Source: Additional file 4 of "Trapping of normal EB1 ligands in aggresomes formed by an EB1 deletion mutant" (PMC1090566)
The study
EB1 is a protein that associates with microtubule tips and binds APC and the p150glued subunit of dynactin. The authors express in COS-7 cells a GFP fusion of EB1 lacking its N-terminal 100 amino acids (EB1-ΔN2-GFP). This mutant does not bind microtubules directly and was already known to form aggregates near the nucleus. They study these aggregates by live imaging, immunostaining and cell fractionation.

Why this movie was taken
It is part of the live-imaging description of the aggregates under altered microtubule conditions. A living cell expressing EB1-ΔN2-GFP is filmed after 2 h in nocodazole, a drug that depolymerises microtubules; the drug is still present. Single panel, GFP fluorescence through a 40X lens, at 37°C. The greyscale appears inverted, so darker means more GFP fusion protein. One frame every 5 s, 60 frames, so about 5 min if no frames were dropped. No clock, label or scale bar is visible in the frames supplied.

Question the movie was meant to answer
How do the large and small EB1-ΔN2-GFP aggregates behave over time in a cell treated with nocodazole?

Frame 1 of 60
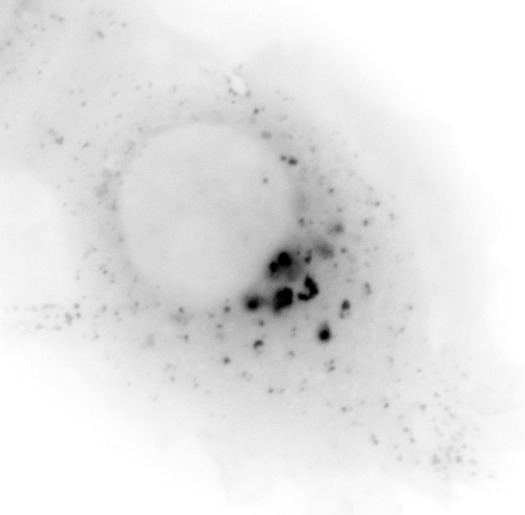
This COS-7 cell is making an EB1 that cannot bind microtubules directly. EB1 normally grips growing microtubule ends through its N-terminal domain, while its C-terminal half dimerises and recruits partners such as APC and p150glued, the dynactin subunit that links to dynein. EB1-ΔN2-GFP loses the first function but keeps the C-terminal half, so it could still engage those partners away from microtubule tips.

The fusion protein is now split between a diffuse cytoplasmic pool and aggregates of very different sizes. Several large, dense, irregular bodies, one of them curved and lobed as if built from smaller units, sit together against one side of the nucleus. Small puncta are scattered through the cytoplasm out to the cell's extensions. The nucleus is paler than the surrounding cytoplasm, and the few spots over it probably lie above or below it.

In other cells, misfolded proteins are carried by dynein along microtubules into a juxtanuclear aggresome. After 2 h in nocodazole most such tracks should be gone, yet a perinuclear cluster is present; it may have formed before treatment, or be held by something else. The scattered puncta could be material that can no longer be delivered, but one frame cannot show this. The movie tests whether large and small aggregates still move, fuse or split without those tracks.

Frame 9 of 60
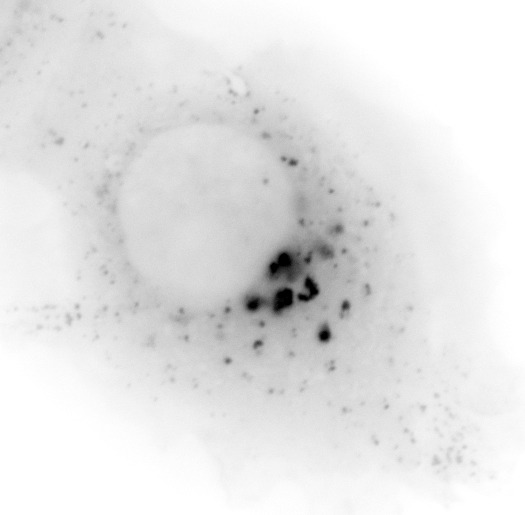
Over about 40 s the aggregates hold their places, so the cell shows no sign of long-range transport of EB1-ΔN2-GFP. The large juxtanuclear bodies keep their spacing and outlines, including the curved, lobed one, and none fuses or splits. Most small puncta can be matched one to one with their earlier positions, with the same neighbours, and shift by no more than about their own width.

In other cells, dynein carries cargo at roughly 1 µm/s, so even a brief run would have displaced a punctum clearly. The stillness fits a cytoplasm with few microtubule tracks left. The puncta also barely wander, so they are probably caged by the crowded cytoplasm, actin or intermediate filaments, or attached to organelles. Without an untreated cell here, immobility cannot be pinned on nocodazole. Steady aggregates may still exchange molecules with the diffuse pool, which this imaging would not reveal.

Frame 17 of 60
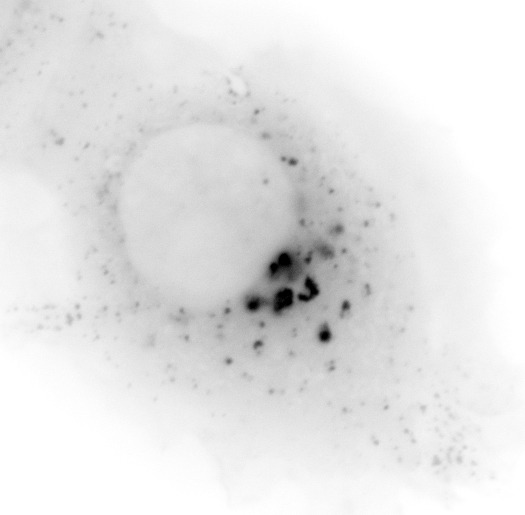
The aggregates remain in place over a further 40 s, about 80 s in all, and their persistent shapes now say something about their material. The curved body keeps its bend and lobes, its blocky neighbour stays irregular, and the close pair of puncta beside the nuclear edge remains two. Liquid droplets a micrometre or so across would usually round up or merge on contact within seconds to minutes, so EB1-ΔN2-GFP is more likely packed into solid or gel-like assemblies, or into clusters of separate units held together by binding partners or other structures.

Small puncta mostly jiggle by a fraction of their width, with no directed runs, which strengthens the case for caging or tethering. One exception is a small elongated aggregate far from the cluster, on the other side of the nucleus: it begins to turn on the spot, by about 20°, so not every aggregate is held rigidly. No punctum visibly joins the juxtanuclear cluster, so the cluster is not growing by capture on this timescale.

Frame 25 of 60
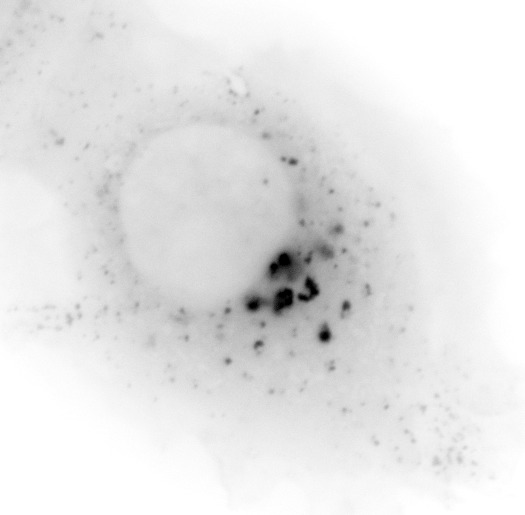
EB1-ΔN2-GFP aggregates of every size have now held their places for about 2 min, and the only clear change is one of orientation. The small elongated aggregate far from the cluster, on the other side of the nucleus, goes on turning by about another 20° without travelling, while its neighbours keep their orientation. A loose or single attachment could allow this, although rearrangement of its parts or tilting out of focus could look the same.

The large juxtanuclear bodies keep their gaps and outlines, and the surrounding puncta keep the same neighbours, with no directed runs, fusion or splitting. The stillness of the smallest puncta is the most telling part. Large bodies would diffuse slowly anyway, but a submicrometre particle free in fluid cytoplasm should wander several of its own widths in this time. That small and large aggregates are similarly still favours confinement or attachment over mere loss of motor transport, though the holding structure is unlabelled. The diffuse signal is slightly paler, which probably reflects bleaching rather than protein moving into the aggregates, since the aggregates pale too.

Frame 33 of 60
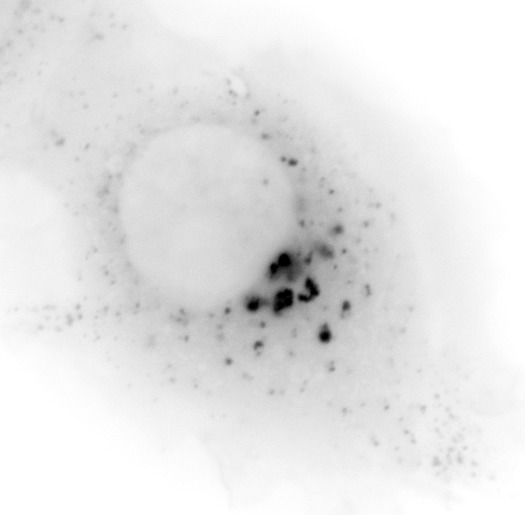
EB1-ΔN2-GFP aggregates of every size keep their places over this 40 s, now for about 160 s. No punctum makes even a brief out-and-back run, so the stillness does not hide short motor-driven excursions longer than the sampling interval. The juxtanuclear bodies neither merge nor round up, and the blocky one still shows paler gaps between its lobes, which supports a solid or clustered make-up.

The confinement extends across the cell. Puncta far out in the extension keep their pattern as well as those beside the nucleus, so whatever holds them is not special to the perinuclear region. They also show no inward drift. In other cells, actin near the edge flows toward the centre at up to about a micrometre per minute, so these puncta are probably not riding such a flow; a more static meshwork or attached organelles remain likelier.

One hazy spot far from the cluster, on the other side of the nucleus, sharpens into a distinct punctum without moving, which is more likely a small vertical shift into focus than new assembly. Nucleus, cytoplasm and aggregates go on paling together, as bleaching would make them.

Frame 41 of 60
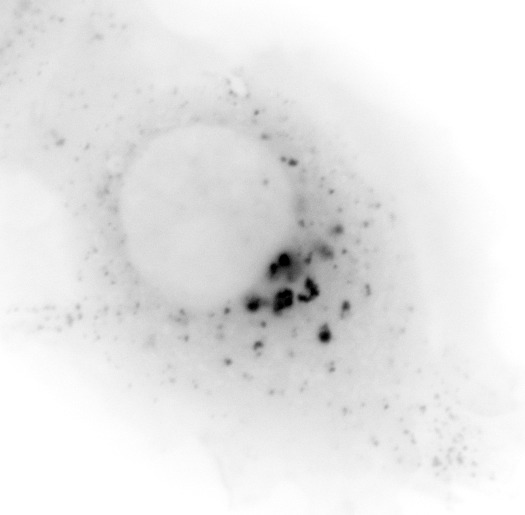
The system did not visibly change over this 40 s, so the EB1-ΔN2-GFP aggregates have now held position for about 200 s. The large juxtanuclear bodies keep their outlines and gaps, and no punctum runs, fuses, splits or joins them.

Most aggregates whose orientation can be read also do not turn. The close pair of puncta beside the nuclear edge keeps the same orientation to within a few degrees, as does the knob on the dense body farther from the nucleus. The small aggregate that turned earlier, on the other side of the nucleus, now keeps its new orientation. A free particle of about a micrometre in fluid cytoplasm would probably tumble within this time, so most aggregates seem restrained in rotation as well as position. That favours a snug meshwork or several attachment points over a single flexible tether for most of them, with the earlier turn showing that the hold can be looser in places.

A few small puncta still shift by a fraction of their width, and not all in the same direction, which fits local jiggling within confinement rather than drift of the whole cell. The holding structure remains unidentified.

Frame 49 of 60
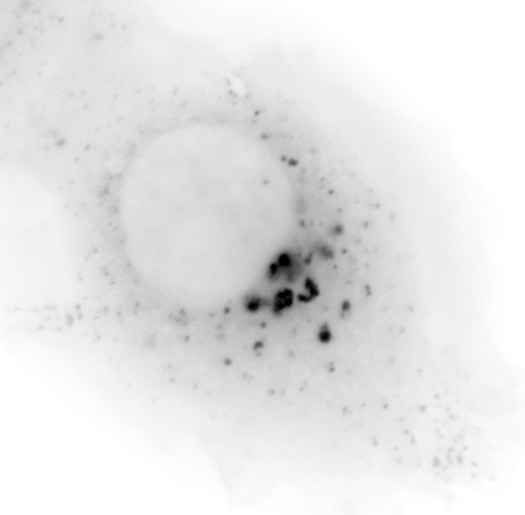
The system did not visibly change over this 40 s: EB1-ΔN2-GFP aggregates of all sizes have now held position for about 240 s. The juxtanuclear bodies keep their outlines and gaps, and the small puncta show only slight local shifts, with no directed run, fusion, splitting or arrival at the cluster.

The cluster's persistence is informative. In other cells, the Golgi also gathers beside the nucleus through dynein and microtubules, and typically scatters into separate stacks within an hour or two of nocodazole. Here the large bodies remain grouped after a similar exposure and are not visibly dispersing, so ongoing microtubule-based pulling is probably not needed to hold them there. Their bulk, mutual attachment or a surrounding meshwork could do so. The cluster may nevertheless have been tighter before the drug, and some drug-resistant microtubules could survive; neither can be checked in this movie.

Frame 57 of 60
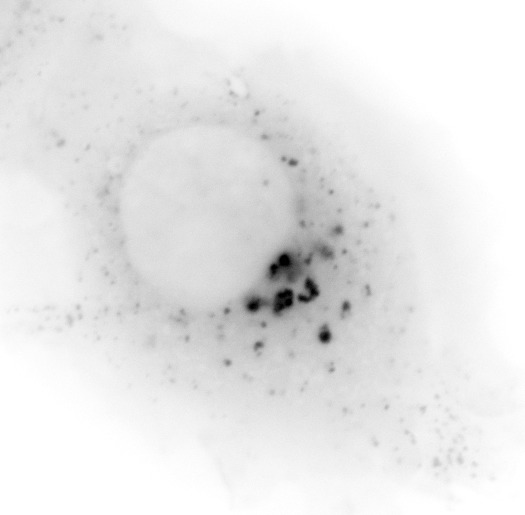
The system did not visibly change over this 40 s. EB1-ΔN2-GFP aggregates, large and small, have now stayed essentially in place for about 280 s, with only slight local shifts and no directed run, fusion or splitting.

The aggregate population is also steady: the puncta that can be followed clearly around the juxtanuclear bodies neither dissolve nor gain new neighbours, even though a diffuse pool remains available. New assembly from that pool is therefore either slow or balanced by loss on this timescale; photobleaching recovery would be needed to tell an inert store from one that exchanges molecules.

In this nocodazole-treated cell, then, aggregates of all sizes are nearly immobile. Loss of microtubule tracks probably explains the absence of long runs, while caging or tethering better explains the weak wandering. An untreated cell would be needed to test the first idea, and actin or intermediate-filament disruption the second.

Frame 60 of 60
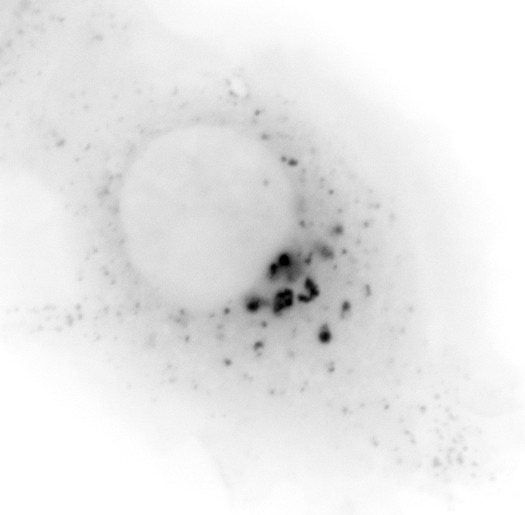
The system did not visibly change over these last 15 s. EB1-ΔN2-GFP aggregates of every size end the movie, after about 295 s, essentially where they began, with the curved and blocky bodies still separate and the small puncta beside them only jiggling in place.

Nocodazole may contribute to this stillness by more than removing tracks. In other cells, microtubule loss releases GEF-H1, which activates RhoA and tightens the actomyosin network, and vimentin filaments often collapse toward the nucleus. A stiffer actin meshwork could cage aggregates throughout the cytoplasm. Collapsed vimentin would explain mainly the perinuclear ones, so it fits less well with the equally steady puncta far out in the extension. Low ATP or general ill health could also quieten the cytoplasm; the cell keeps its outline, but that does not rule this out. The movie therefore shows near-immobility at all sizes, not its cause.

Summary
EB1-ΔN2-GFP cannot grip microtubules directly, but its C-terminal half can still dimerise and could recruit partners such as APC and p150glued. In this nocodazole-treated COS-7 cell, the protein is split between a diffuse cytoplasmic pool, large lobed bodies on one side of the nucleus and small puncta reaching into the extensions.

From 0 to 295 s the large bodies kept their spacing and main outlines. Most puncta ended within about a fifth of their own width of where they began, and nearly all within about half. I saw no directed run, fusion, splitting or delivery to the cluster. One small elongated aggregate far from the cluster turned on the spot by about 40° between roughly 60 and 120 s, then stayed. Nucleus, cytoplasm and aggregates paled together by about a tenth, probably from bleaching.

Loss of microtubule tracks probably explains the lack of long-range transport. The weak wandering of even the smallest puncta suggests caging or tethering, perhaps by actin, intermediate filaments or organelles. Irregular shapes that did not round up suggest solid, gel-like or clustered assemblies.

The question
Large and small EB1-ΔN2-GFP aggregates both stay nearly immobile for about 5 min in nocodazole. Large bodies hold their positions and separate identities; small puncta jiggle locally without travelling. Frames 1, 17, 33, 49 and 60 show this, because the same bodies and most neighbouring puncta can be matched throughout.

The movie answers the descriptive question clearly for this cell and interval, although 5 s sampling could miss very brief excursions. Alone it does not show that nocodazole causes the immobility, because it contains no untreated cell and no microtubule label. The study's companion movies make that likelier: in untreated cells the aggregate is a more compact mass that keeps remodelling and sends out projections, and after nocodazole is washed out puncta move again and the perinuclear mass grows. Those are different cells, some filmed at another magnification or interval, so the comparison is qualitative. This movie also cannot show whether molecules exchange between the aggregates and the diffuse pool.

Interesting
1. The blocky juxtanuclear body shows paler internal gaps, clearest from frame 33, and the curved body stays lobed. They may be packed smaller units or protein coating vesicles. I am fairly sure of the substructure, but not that it developed during the movie: the body starts at the limit of the display range, and bleaching probably unmasks the gaps. Its nature is a guess. Correlative electron microscopy would distinguish these, and photobleaching recovery would test internal mobility.

2. Puncta in the far extension are about as confined as those near the nucleus, and small puncta wander no more than large bodies beyond what measurement error would explain. A cell-wide meshwork or organelle attachment could hold them. I am fairly sure of the confinement, unsure of the cause. Tracking puncta after latrunculin, and co-imaging vimentin and organelle markers, would test this.

3. The turn of one far aggregate, from about frame 13 to frame 25, is the clearest motion in the cell. It may hang from a looser attachment, or its parts may have rearranged. I am fairly sure its outline reoriented, unsure why. Other small changes are weaker: a faint spot becomes clearer beside a small body below the cluster, a looped body farther out looks thinner, and a hazy spot across the nucleus sharpens near frame 33. A focus shift is equally plausible for these. Fast z-stacks would decide.

